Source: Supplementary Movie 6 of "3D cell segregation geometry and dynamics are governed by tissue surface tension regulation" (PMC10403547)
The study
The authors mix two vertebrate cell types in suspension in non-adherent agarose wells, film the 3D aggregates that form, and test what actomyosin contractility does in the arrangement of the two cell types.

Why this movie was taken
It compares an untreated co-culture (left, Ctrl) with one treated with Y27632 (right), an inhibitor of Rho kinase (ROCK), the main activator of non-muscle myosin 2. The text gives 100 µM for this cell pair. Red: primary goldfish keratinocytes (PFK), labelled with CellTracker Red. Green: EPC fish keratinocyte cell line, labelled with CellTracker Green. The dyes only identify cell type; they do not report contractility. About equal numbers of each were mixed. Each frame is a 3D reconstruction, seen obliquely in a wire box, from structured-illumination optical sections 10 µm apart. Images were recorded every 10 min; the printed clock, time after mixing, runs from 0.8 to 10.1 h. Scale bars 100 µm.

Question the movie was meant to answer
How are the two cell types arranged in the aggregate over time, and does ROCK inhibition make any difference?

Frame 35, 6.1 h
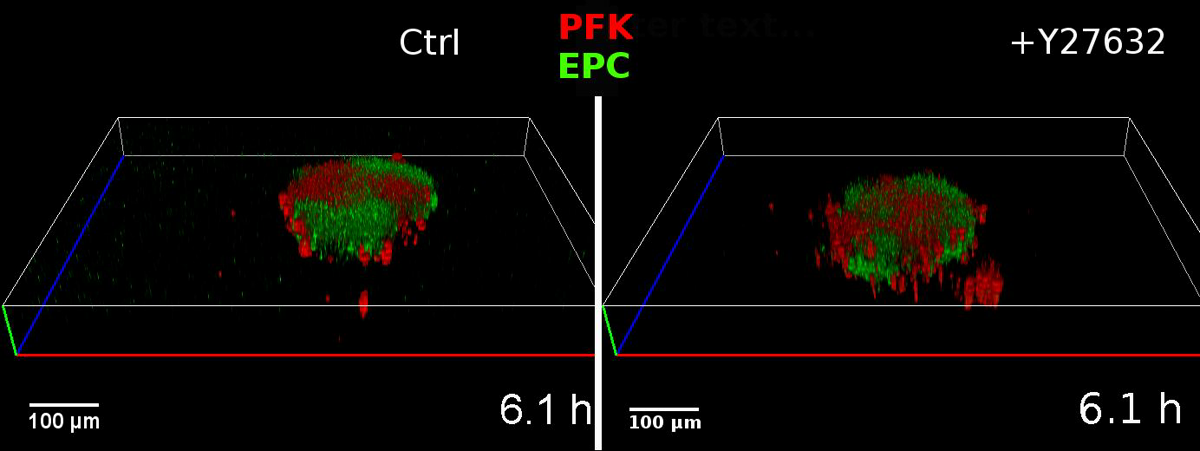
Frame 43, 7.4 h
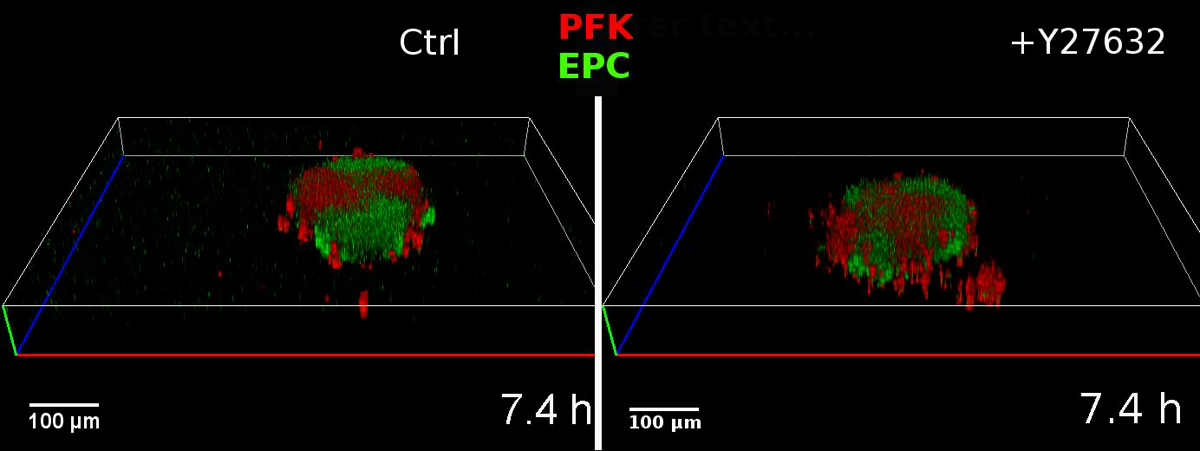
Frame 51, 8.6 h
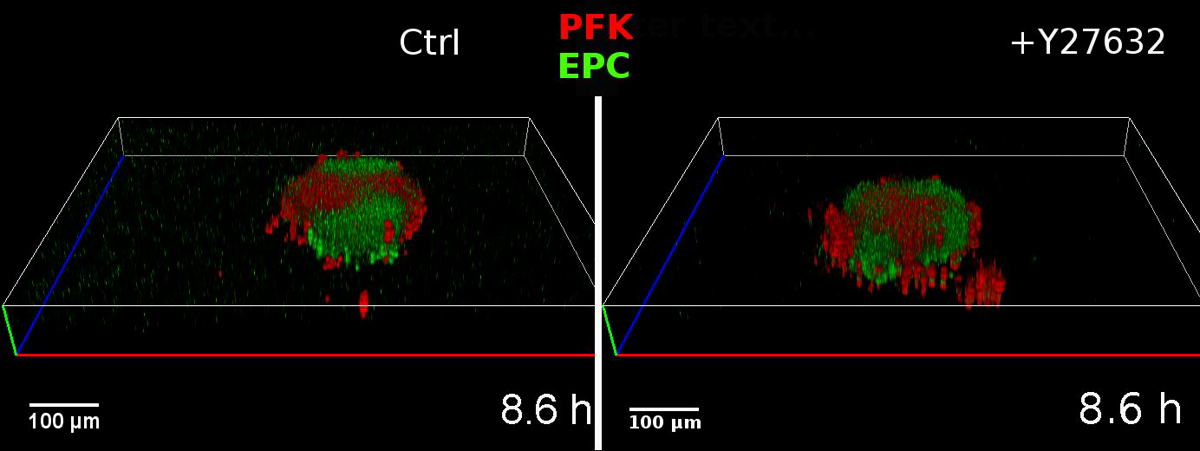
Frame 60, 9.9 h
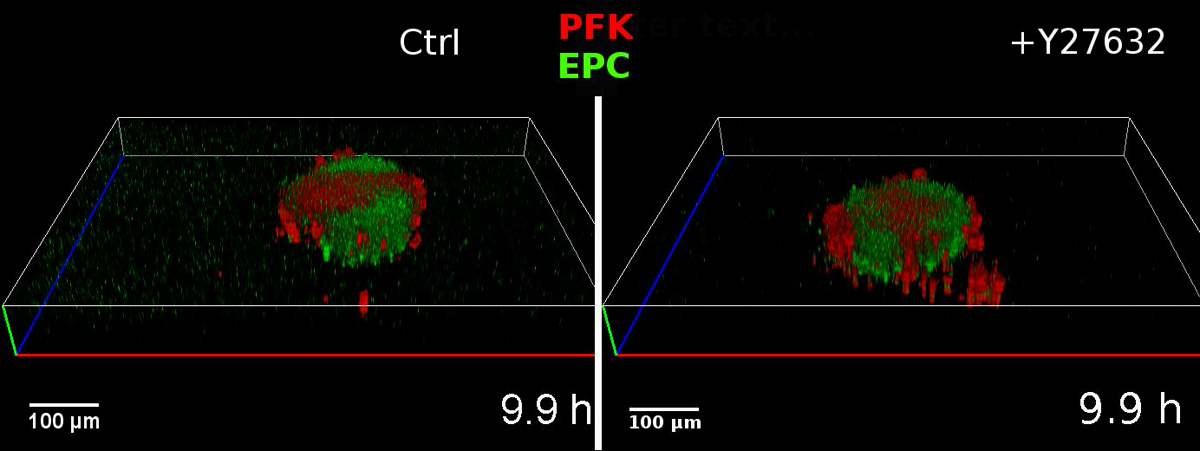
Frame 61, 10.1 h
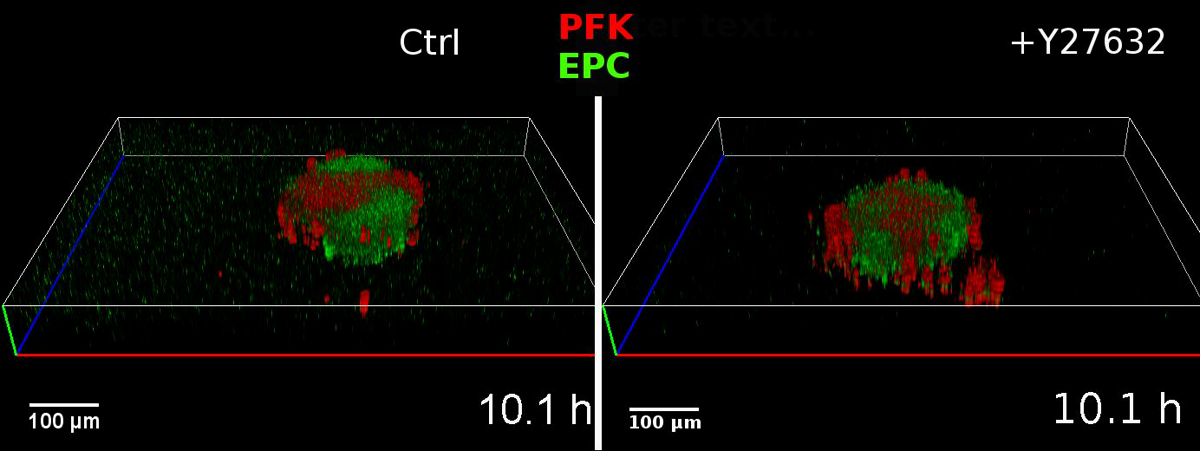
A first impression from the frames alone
Control aggregate turns as one body, partly reverses, then turns again; the ROCK-inhibited one shows no comparable turn. Seen: after about 6.9 h the PFK knobs at the back move one way while the near EPC face moves the other. Both swing partly back by 8.4 h, and a smaller turn follows by 9.1 h. Loose PFK in front stay put, so stage drift does not explain it. The turn starts only after compaction and domain coarsening have largely levelled off. The Y27632 aggregate keeps its landmarks in place throughout. Known: in some other epithelial spheroids and acini, coordinated migration drives rotation and depends on actomyosin. Inference: uneven traction by PFK knobs at the rim could rock the control back and forth, and ROCK inhibition or a stickier rim could suppress this. Fluid motion or a bump from the EPC clump that joined the flank around 6.6-6.9 h is an equally open explanation.

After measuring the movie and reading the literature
Untreated clumps rock; ROCK-inhibited clumps stay still
In three of three filmed pairs an untreated cell clump rocked by a few degrees between pictures while its partner with Rho kinase blocked barely turned, but the films cannot tell whether the cells or jolts to the dish cause the rocking.

What cannot be settled comes first: no bead, fixed aggregate, floor view or replicate well is available, so the cause of the motion is untested, and each condition is one aggregate per cell pair.

The control aggregate does turn. From about 7.1 h the PFK knobs at the far edge move left while the near EPC face moves right, and the EPC clump on the right flank travels backward. A plan-view flow fit gives two separate turn rates that agree step by step (r = 0.96), though the residual is largest at the fastest step, so the turn is nearly rather than exactly rigid. The angle is about +33 degrees over 7.0-8.15 h, then -8, then +6. A loose PFK cell in front stays put. The ROCK-inhibited aggregate moves about a degree over the same time, and turns injected into its frames are recovered.

The first reading needs changing: this is the largest swing of an aggregate that rocks throughout, at 2.3 degrees rms per step outside that hour against 0.35 under Y27632. Rocking occurs in 4 of 4 other untreated aggregates, from 1.2 to 2.6 degrees. In Movies 7 and 8 the Y27632 partners are at about 0.4, so the contrast holds in 3 of 3 pairs. The one-way swing is not repeated in Movie 3, the only other PFK/EPC aggregate (0 of 1). The S100A4 aggregate, with myosin assembly blocked in one cell type, rocks less than its control, but is larger.

I lean towards passive rocking: a contractile aggregate on agarose is poorly anchored and is turned by small jolts, while an inhibited one is held. The powered stage and memoryless steps at 2.5-7 h fit. Several measurements do not. In Movies 6 and 3 rocking does not grow as area falls; in Movie 7 it begins while the control is still wide; control and treated areas are similar in Movie 6; and the treated centroid is no steadier. Some motion in the Movie 7 and 8 controls is not rigid turning. Cell-driven, ROCK-dependent turning remains nearly as likely, and the seven same-sign steps of the swing favour it. The clump that joined at frames 39-40 may have triggered that swing but not the rest. The 3D view is mirrored relative to epifluorescence, so handedness should not be quoted.

In the parts read the source neither reports nor plots turning; Supplementary Fig. 1 was read only as a legend. Five searches found no match, and the closest remembered work could not be opened. Beads and fixed aggregates filmed on the same stage would decide.

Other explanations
1. Cell-driven turning by ROCK-dependent traction or rearrangement (about 35%). For: absent in 3 of 3 inhibited aggregates; 7 of 7 same-sign steps in the big swing; lag-1 memory of 0.42 when the swing is included; larger fit residual in controls. Against: no step memory at 2.5-7 h, non-adherent floor, no tracks.
2. The EPC clump joining the right flank (about 10% as sole cause; possible trigger of the one swing). For: present at frames 39-40, just before the turn, then carried backward. Against: cannot explain rocking at other times or in other movies.
3. Size or late compaction of treated aggregates alone (about 10%). For: treated ones stay larger in Movies 7 and 8; in Movie 8 near 30,000-33,000 px the gap is only 0.53 vs 0.2. Against: Movie 6 at similar area; Movie 7 at 30,500 vs 32,200 px, 2.6 vs 0.5.
4. Stage drift, rendering or flow artefact (under 5%). Against: front and back move oppositely, loose cell fixed, injected turns recovered in the Movie 6 Y27632 panel, epi view agrees in Movies 10 and 11. Gap: injection was not repeated in the Y27632 panels of Movies 7 and 8.
Percentages are judgements; causes can act together.

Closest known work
The only paper opened is the source, PMC10403547 (in part): same aggregates; reports slower segregation under ROCK inhibition and less compaction with S100A4, and in the parts read nothing on whole-aggregate turning. What is left as new is only the measured turning and its contrast with Y27632.
PMC6934852 (opening of abstract only, not opened): ROCK blockade in primary human keratinocytes and A431 reduces migration, contractility and focal adhesions; not aggregates.
PMC7616083 (abstract only, not opened): choanoflagellate colonies as aggregate random walkers; driven by flagella.
Rotating mammary spheres and acini in gel (Tanner et al. 2012) are a lead from memory; I tried PMC3277511 and it is not in the open collection. As remembered, that rotation is persistent and matrix-embedded, unlike jerky rocking on agarose. No comparison was tested. Five searches gave no match, and their hits were mostly off topic.

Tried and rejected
First flow run gave no output; rerun at half size. Threshold tracking of the back knob broke up on the box line and three small loose cells could not be tracked. Common jolts to Movie 3 and the control: signed r = 0.28, circular-shift p = 0.05 over the whole film but 0.16 after 2.5 h, step sizes uncorrelated; not known to be the same dish; no conclusion. Results against rigid turning elsewhere: wx and wy disagree in Movie 7 control frames 41-80 (3 vs 20 deg) and in Movie 8 control frames 76-101 (-8 vs +15, r = 0.29), so part of the motion there is shape change or rolling. Movies 7, 8, 10, 11 have duplicate frames, so rates are per distinct frame.

